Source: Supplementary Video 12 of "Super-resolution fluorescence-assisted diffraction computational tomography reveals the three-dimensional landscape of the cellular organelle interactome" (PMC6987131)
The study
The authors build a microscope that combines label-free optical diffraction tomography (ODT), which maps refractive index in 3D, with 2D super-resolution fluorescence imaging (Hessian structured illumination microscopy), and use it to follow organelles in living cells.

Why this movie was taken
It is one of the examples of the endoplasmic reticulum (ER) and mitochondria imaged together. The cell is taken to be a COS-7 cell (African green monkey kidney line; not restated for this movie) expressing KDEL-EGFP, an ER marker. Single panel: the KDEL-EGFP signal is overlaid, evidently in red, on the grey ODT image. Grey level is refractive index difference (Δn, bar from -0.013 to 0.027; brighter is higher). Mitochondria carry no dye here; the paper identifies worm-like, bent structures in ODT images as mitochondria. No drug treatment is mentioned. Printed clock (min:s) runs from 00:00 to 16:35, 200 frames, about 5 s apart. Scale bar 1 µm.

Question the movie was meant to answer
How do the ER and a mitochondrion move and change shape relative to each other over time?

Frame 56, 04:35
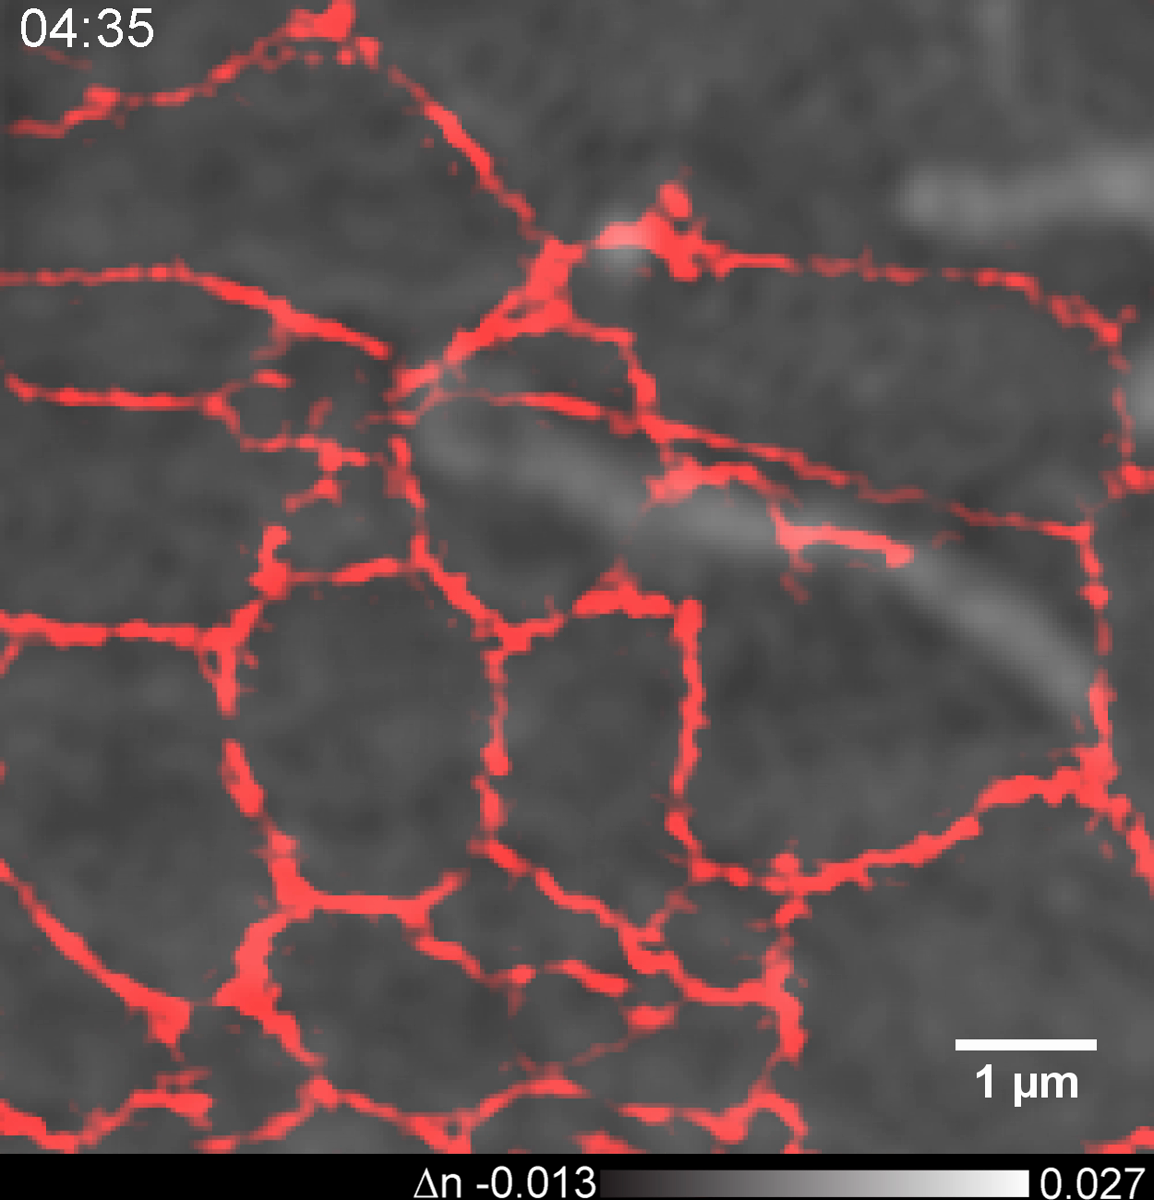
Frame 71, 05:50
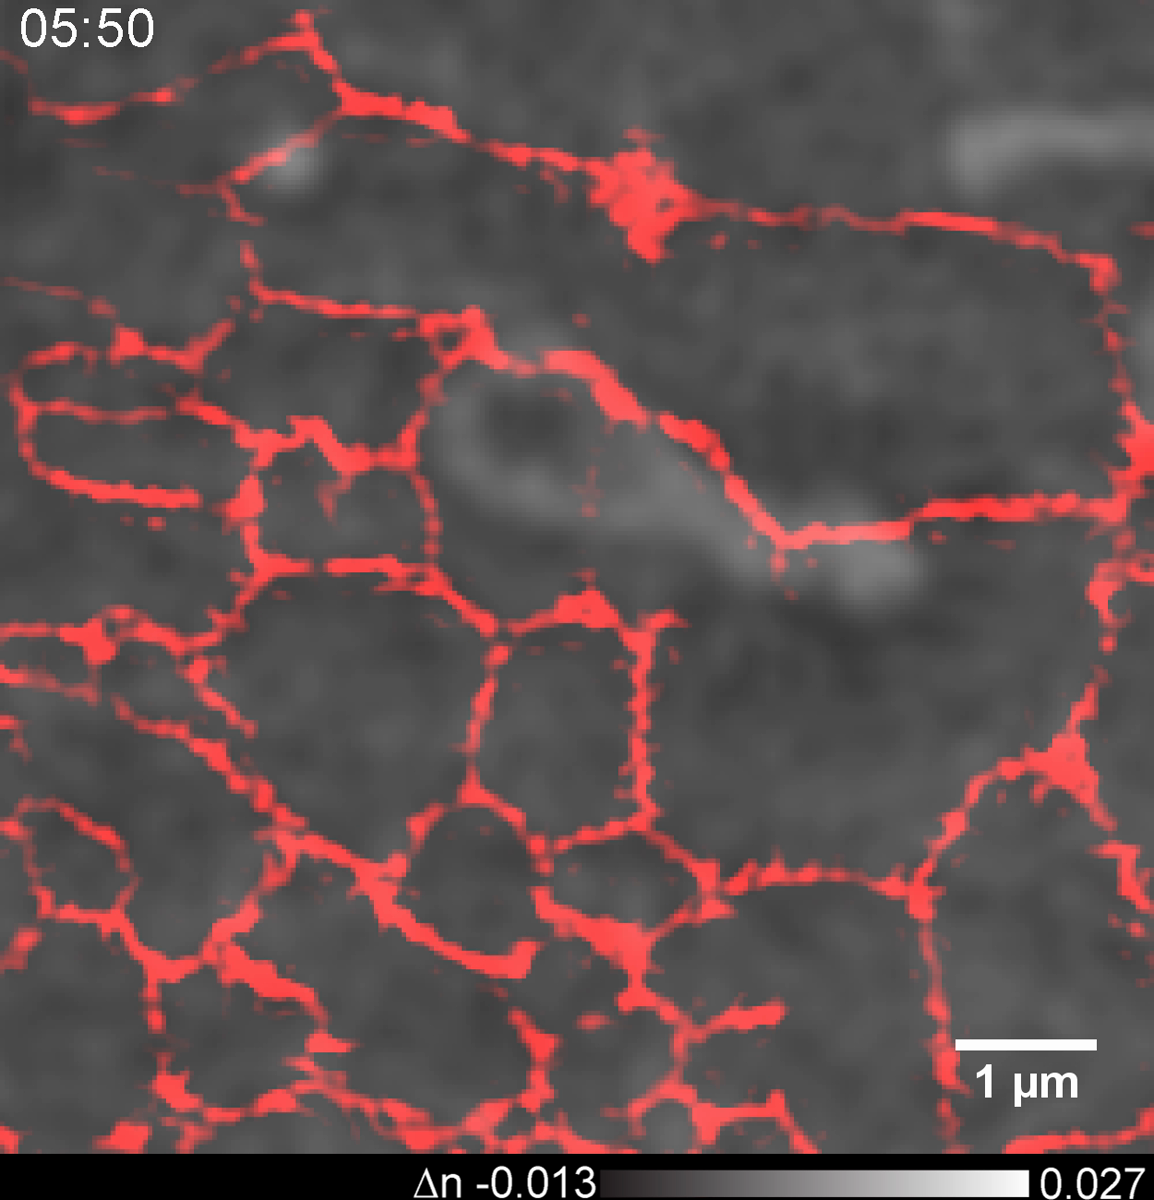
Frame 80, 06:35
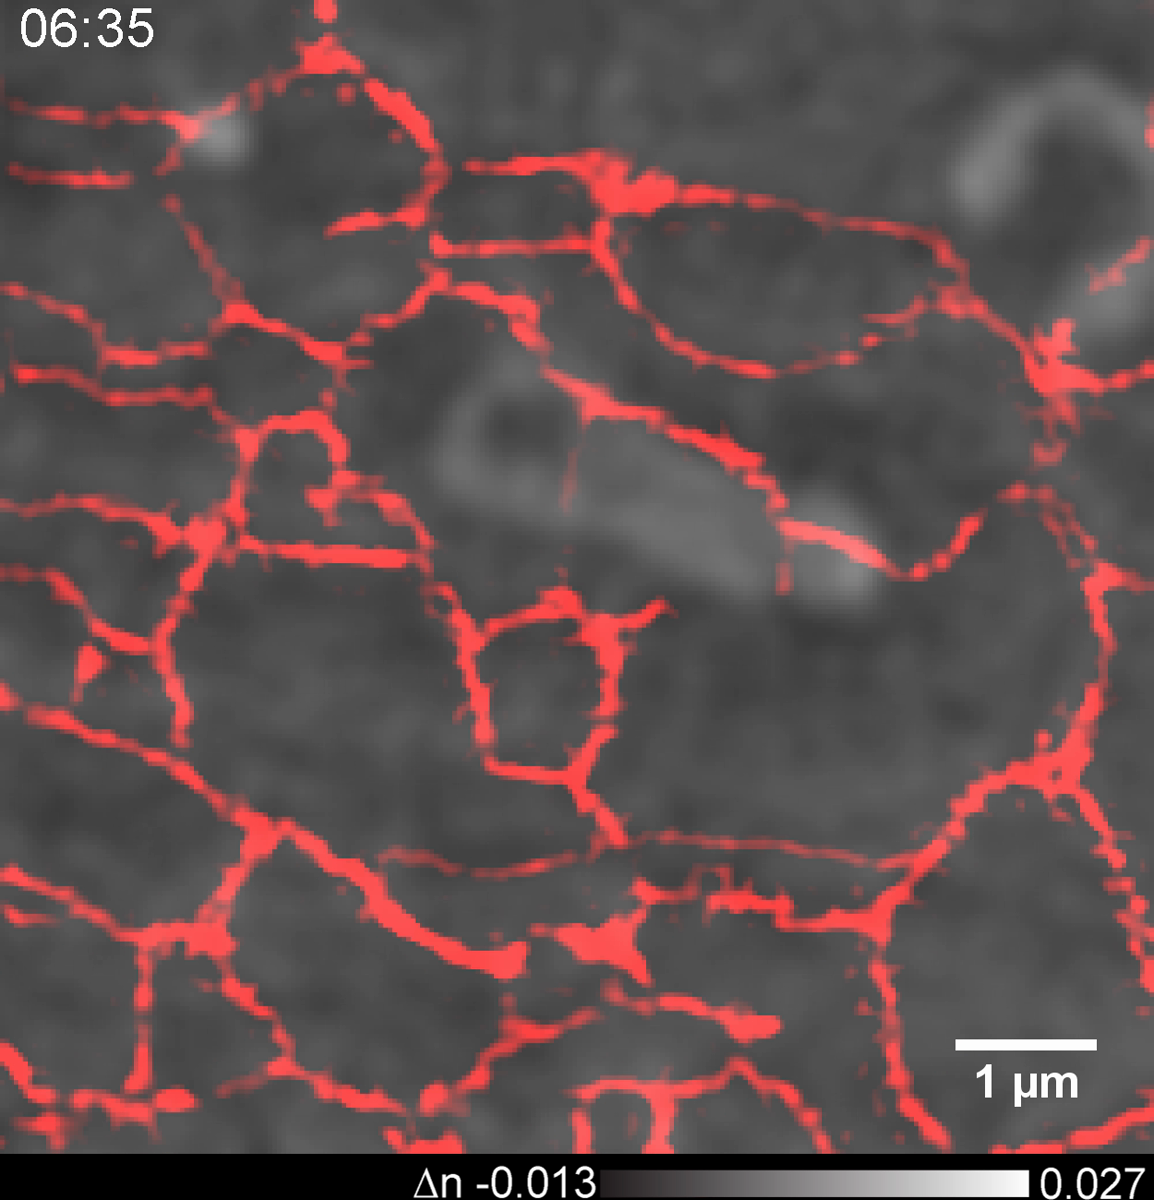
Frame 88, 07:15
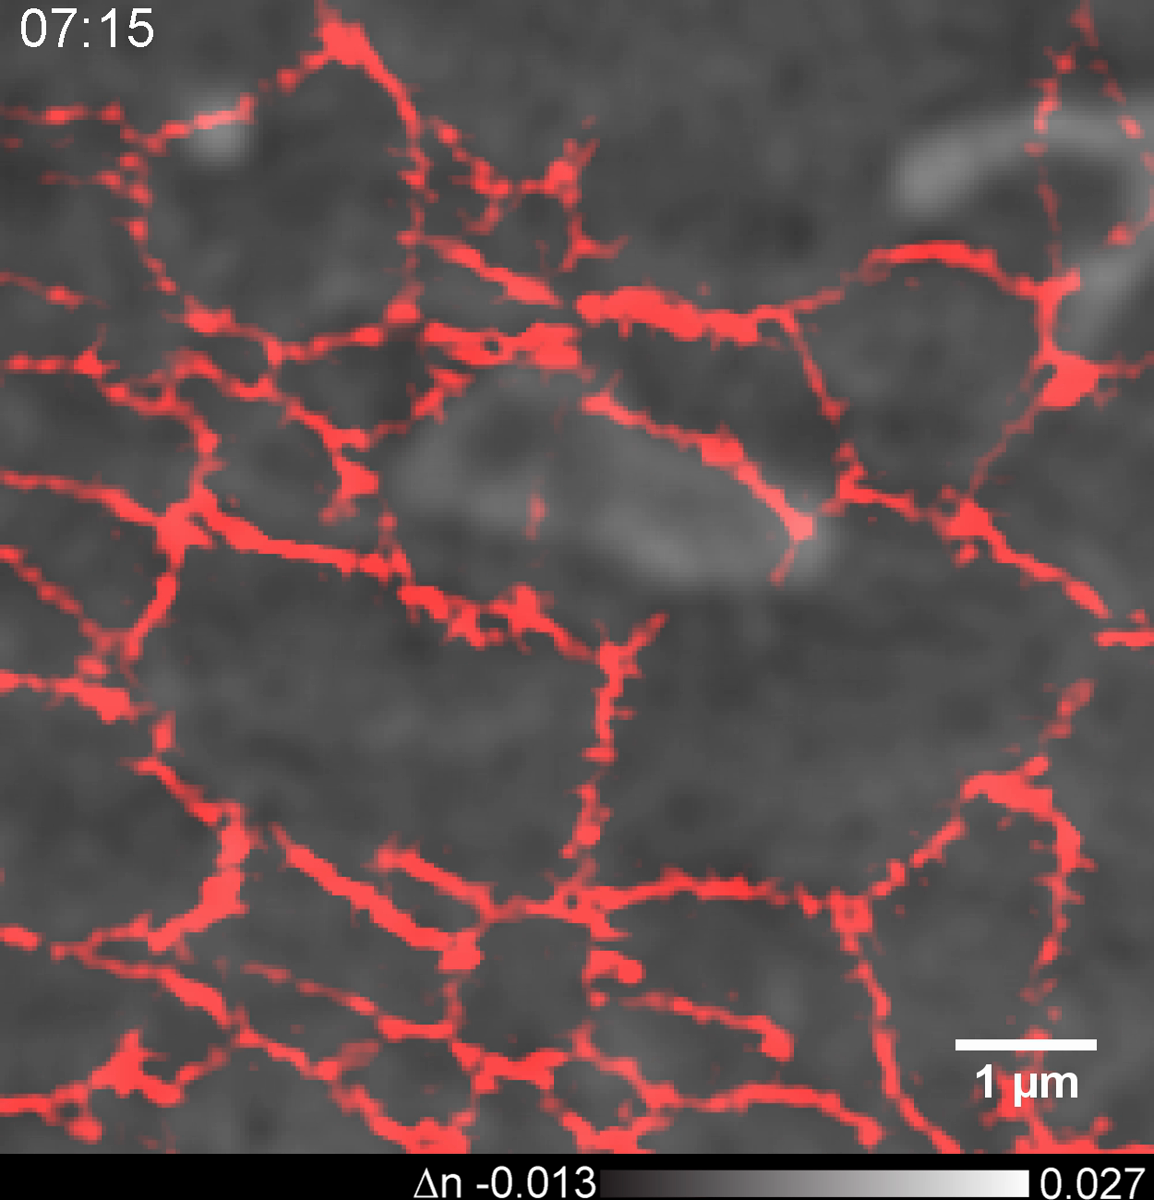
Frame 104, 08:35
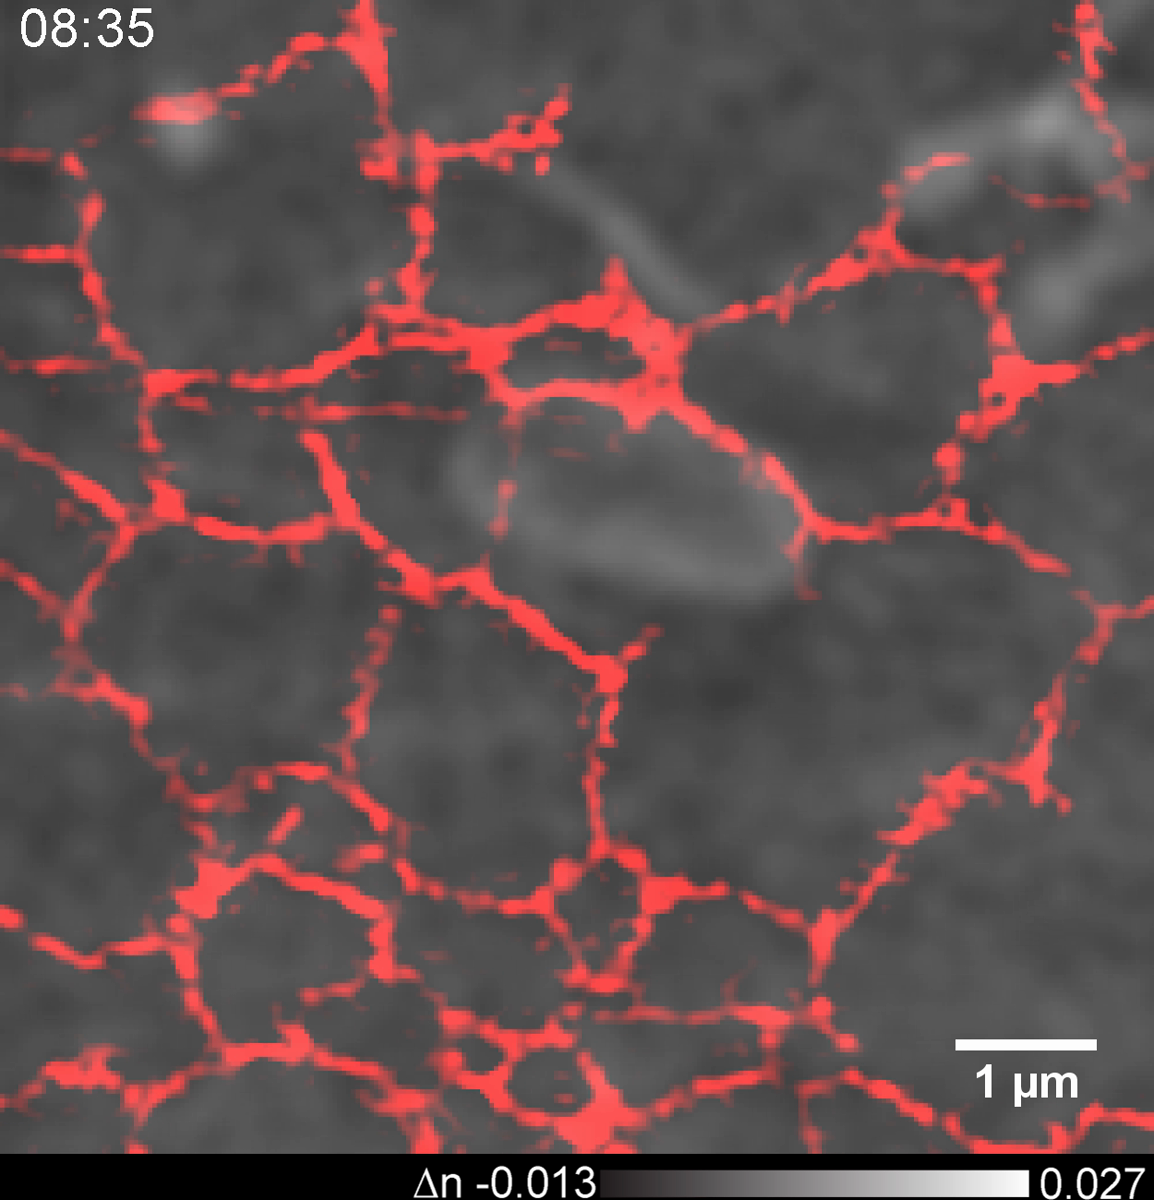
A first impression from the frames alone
A rod-shaped mitochondrion curls, compacts to a rimmed oval, then re-extends as a ring with an arm on each side. Seen: the rod curls at its left end by 04:30, widens into a loop by 05:10-05:50 and compacts to about 2.5 µm by about 08:00. It stays a rimmed oval to about 12:35, then draws out an arm on the right and a thinner tail on the left while a low-index core remains. The right neck stays continuous. Established: ring or 'donut' mitochondria are known under depolarization or stress and can recover. What is unusual is the whole cycle in one untreated organelle within 17 min, with the ends pulled out while the ring is kept. Inference: a loop held closed by overlap, self-fusion or adhesion would resist pulling, whereas a simple fold should open. The overlay cannot separate a closed ring, an open curl or a flattened indented body.

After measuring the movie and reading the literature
Mitochondrion loops, probably flattens, then re-extends
In one mitochondrion, over twelve minutes, one end of a rod curled into an open loop, the body became a rimmed oval that was probably a thin plate or bowl, and it then drew out again into a small ring or dimple with an arm on each side.

What cannot be settled comes first. The movie shows one plane, with no membrane marker, potential dye or microtubules, and the full cycle occurs in one mitochondrion. It was not seen in the frames sampled from four other movies. Shape in depth and cause are therefore untested.

The sequence itself is real. In the green channel, which removes the ER overlay, one mitochondrion goes from rod to end loop, to rimmed oval, and back to an elongated body with a small ring or dimple and an arm on each side. Length falls from about 6 to 2.7 µm and returns to about 5.2 µm. No repeated frames or display shift explains this.

The first reader inferred one persistent loop. The pixels lean against that. The early loop encloses a core at or below background. The oval's core is three times larger but averages about 11 grey levels above background, 45% of the rim, where simulated open rings read 5-31%. A thin plate or shallow bowl fits best. Some measurements go the other way: the oval's darkest point is near background, the blur model misfits the early loop, and loops in the second mitochondrion and in Video 11 give mixed core values. Filled area stays near 3 µm², but summed refractive-index excess dips 14% and then ends above its start, so material conservation is not shown. The final ring is too small to tell hole from dimple, so it does not prove self-fusion.

The paper already prints this event as Fig. 4c and says ER pulling on both sides expands the mitochondrion into a sheet. The sheet reading agrees with my measurements. The evidence for the cause is mixed. Both ends lie at ER in frames 113-130, and the right end does from frame 87 to 152. During the shape change, however, only one end at a time touches ER, contour cover is close to chance, and it is below chance in frames 113-152. The right arm emerges within one 5-s step, with its tip 0.4-0.6 µm from visible ER until about frame 165; later it meets ER. ER crosses the arm's neck, and out-of-plane ER is invisible.

Related parts appear as an in-line ring in Video 11 and perforated plates in Video 13 (2 of 4 movies). The nearest independent work is rapid shortening to false rings after uncoupling (PMC5762872); reversible donuts under inhibitors are cited in a review. Brief stress remains possible. What is left as new is modest: the loop phase, the recovery and one arm that starts away from visible ER. The raw z-stack would decide the shape.

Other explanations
A. Closed self-fused donut throughout (first reader's inference). For: low core at loop and final ring, oval minimum near background. Against: oval core mean too high, rim not closed in about 101-112. About 18%.
B. Indented spheroid after brief depolarization or light stress: PMC5762872 shows similar shortening under CCCP within 10 min. For: similar time and shape; the second mitochondrion also curls. Against: no drug mentioned and full re-extension, but potential was not measured. As a cause (not exclusive with the plate/bowl shape) about 35%.
C. Osmotic swelling: summed Δn falls 14% from rod to oval and mean Δn partly recovers. About 10%.
D. Two overlapping mitochondria: no second organelle is seen entering in the frames viewed. About 5%.
E. ER pulling on both sides (authors): end contacts fit in frames 113-130, after the expansion; contacts during expansion and arm emergence do not. About 25% as main driver.
F. Focus, drift or display artefact: background steady, neighbours sharp. About 3%.

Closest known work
PMC6987131 (source, opened): the same event, reported as ER-driven sheet expansion. Left over: the loop phase, the recovery and the measurements.
PMC5762872 (opened, selected passages): under CCCP, mitochondria shorten within 10 min without fission or fusion and most apparent rings are indented spheroids without a through hole. Same: shortening and false ring. Differs: drug, globular rather than plate-like, no full recovery in the passages read.
PMC10997448 (review, opened, selected passages): cites Ahmad et al. for transient, reversible tubule-to-donut change under complex I/III inhibitors. Same: reversible ring. Differs: inhibitors. The Ahmad paper was not opened.
PMC12211560 and PMC4247758 (search openings only): sphere-tubule transition model; mitochondrial spheroids.

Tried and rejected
First segmentation lost part of the faint upper rim around frames 86-112; its dip in area and summed signal is a mask artefact, so a check (closing step, global background) was used. The hole finder caught the second mitochondrion only partly, because it leaves the crop and its core values are mixed. The Video 11 ring is intermittent. Left-end ER distances after about frame 185 are unreliable because the mask end jumps. Strict conservation of material was dropped: summed Δn ends 17% above the rod value and 37% above the oval. Searches for spontaneous reversible donuts or sheets gave no closer match.

